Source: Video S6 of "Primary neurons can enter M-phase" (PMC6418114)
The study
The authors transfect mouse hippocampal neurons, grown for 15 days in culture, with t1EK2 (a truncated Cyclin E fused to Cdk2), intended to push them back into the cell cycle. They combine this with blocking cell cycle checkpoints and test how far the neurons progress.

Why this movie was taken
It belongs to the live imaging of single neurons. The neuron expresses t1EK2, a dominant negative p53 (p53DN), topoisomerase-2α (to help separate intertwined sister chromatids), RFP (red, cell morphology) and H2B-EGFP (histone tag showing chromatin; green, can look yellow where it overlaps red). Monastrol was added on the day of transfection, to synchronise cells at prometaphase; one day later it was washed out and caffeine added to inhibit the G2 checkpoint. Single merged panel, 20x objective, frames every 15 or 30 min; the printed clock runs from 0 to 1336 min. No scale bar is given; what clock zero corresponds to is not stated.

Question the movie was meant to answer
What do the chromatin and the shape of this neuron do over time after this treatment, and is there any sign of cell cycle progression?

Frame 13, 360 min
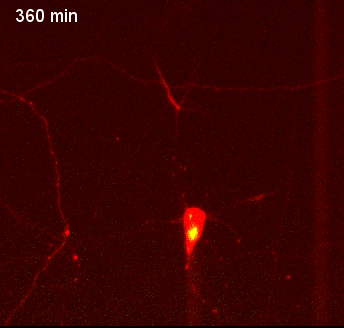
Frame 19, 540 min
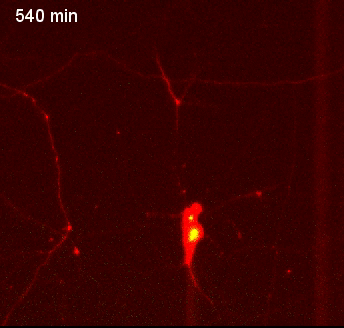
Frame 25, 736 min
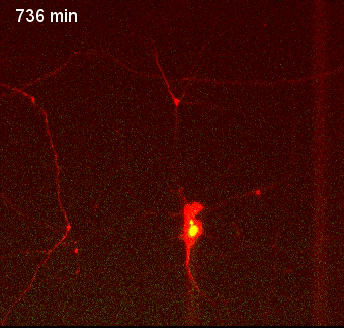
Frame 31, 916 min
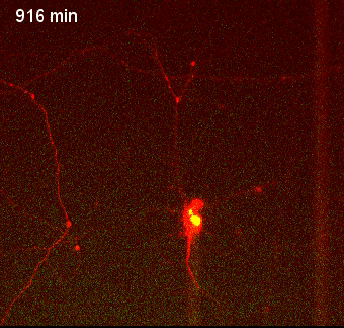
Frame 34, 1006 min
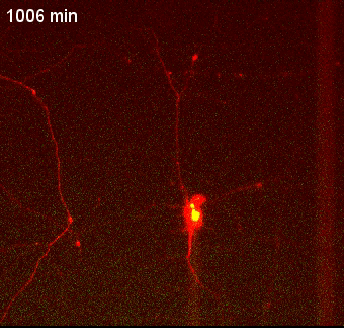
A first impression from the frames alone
A small chromatin body moves out to about two nuclear diameters, then returns. Seen: a discrete H2B-EGFP body separates apically from 510 min, is farthest at about 600 min, and nearly touches the main mass by 736 min, while the soma keeps a one-sided notch between the two. Established: chromatin bridges, lagging chromosomes and failed furrows can follow defective chromosome segregation. Inference: the outward phase could be a very unequal anaphase-like movement and the return a recoil along a residual chromatin link; motor transport or cytoplasmic flow carrying a micronucleus is equally possible. Re-approach is not expected of completed segregation.

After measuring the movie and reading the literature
A chromatin fragment separates, then returns, during failed division
In one neuron pushed into dividing, a fragment carrying roughly a tenth of the chromatin signal moved about two nucleus widths from the rest as the cell body stretched and pinched on one side, then came back over about two hours while the pinch was still there.

What counts against a broad claim comes first. This is one excursion in one neuron, with no full repeat in five other movies opened, and no spindle, envelope, furrow or tether marker exists for this cell. Mechanism is untested.

The observation itself holds. Chromatin condenses at about 90 min, and faint specks later lie outside the main mass. At 510 min a one-sided notch appears in the soma and a compact H2B-EGFP body is detached apically. Centre-to-centre distance rises from 13 to 25 pixels by 600 min, about two nuclear diameters, and falls to 8 pixels by 736 min. The body's flux stays near 10-15% of the chromatin signal, and both masses move in opposite directions on the way out. The background change at 706 min comes after the return began.

The first account needs two corrections: chromatin lay outside the main mass hours earlier, though continuity through 450-480 min is unproven; and the body passes the notch by at most 4 pixels before withdrawing.

I favour a failed, very unequal mitotic exit (about 55%). Notch and separation begin together, and separation follows soma length over eleven frames (r 0.64-0.88). In S8, an unequal split grows with elongation and later closes by 23% as the cell span shortens. In S7 the lobes separate and stay apart.

Several measurements go against tight mechanical coupling. Within 510-676 min r is only 0.24-0.72, and frame-to-frame changes barely correlate. Soma length peaks one frame before separation at most settings. The largest approach, 7 pixels from 630 to 676 min, occurs without shortening at nine of nine settings, and the notch remains deep until 826 min. So neither shortening nor notch relaxation explains that step. Recoil on a DNA tether (15%) or motor-driven movement (20%) remain possible; no H2B link is visible at maximum separation, but black-level clipping could hide a faint one.

The authors count this movie as an anaphase/cytokinesis failure. Figures 4, 5, 6 and S2 show fixed or other neurons: one-sided furrows, a bridge, unequal multinucleation. None shows this path. The nearest opened paper, PMC3343085, already shows division undone by furrow regression in epithelial cells with chromatin bridges. What is left as new is the measured out-and-back path in a single neuron, and the seen order that the fragment returns before the notch relaxes.

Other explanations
1. Recoil along a DNA or chromatin tether (first reader's idea), about 15%. For: the largest approach step is not matched by soma shortening; bridges occur in other neurons of the paper. Against: no visible H2B link at maximum separation, whereas the S7 bridge is seen in its enhanced inset; return takes over 100 min. An ultrafine or clipped dim link is not excluded. Untested.
2. Micronucleus moved by motors or cytoplasmic flow, unrelated to segregation, about 20%. For: slow (about 0.2 px/min at most), loose coupling to soma length; kinesin-dependent nuclear movement is known in neurons that divided nuclei. Against: onset coincides with the notch and with opposite movement of the main mass. Untested.
3. Rotation or tilt in depth, about 7%. For: single plane. Against: roughly constant flux and spot width (sigma 1.4-1.8 px).
4. Drift, rescaling or splice, below 1%.
5. Death-related fragmentation, about 2%: neuron present to 1336 min with refilled processes (frames supplied), unlike S5.

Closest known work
Nearest opened: PMC3343085 (passages). H2B-GFP time-lapse of mammary epithelial cells: persistent chromatin bridges induce furrow regression and binucleation 4.6-12 h after anaphase. Same: a division attempt with separated chromatin is undone. Differs: visible bridges, proliferating cells.
PMC6418114 (source, opened): same movie, reported as failure only.
PMC3510051 (passages): Drosophila photoreceptor neurons divide nuclei without cytokinesis and move one into the axon, kinesin-dependent; dissociated cells collapse to a round binucleate cell. Differs: whole nucleus; no return in intact tissue in passages read.
PMC7502055 (passages): micronuclei in HeLa-H2B-GFP mostly persist, a minority reincorporate at mitosis; no out-and-back path in passages read.
PMC8218814 (not opened, search text only): backward chromosome movement towards partners in crane-fly anaphase; a lead.
LEFT AS NEW: only the measured path of an unequal fragment in one mammalian neuron, with return before the notch relaxes.

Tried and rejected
Rejected: stage drift; display change (return already under way); focus or brightness change; notch relaxation as trigger of return (depth 6-8 px to 826 min). Not supported step by step: passive stretching. Withdrawn from my first version: return before soma shortening, and the stronger weight on length correlation, which weakens within the 510-676 min frames. No visible H2B link found. No full repeat in S3, S5, S7, S8, S9. S9 could not be measured because the cell leaves the inset.

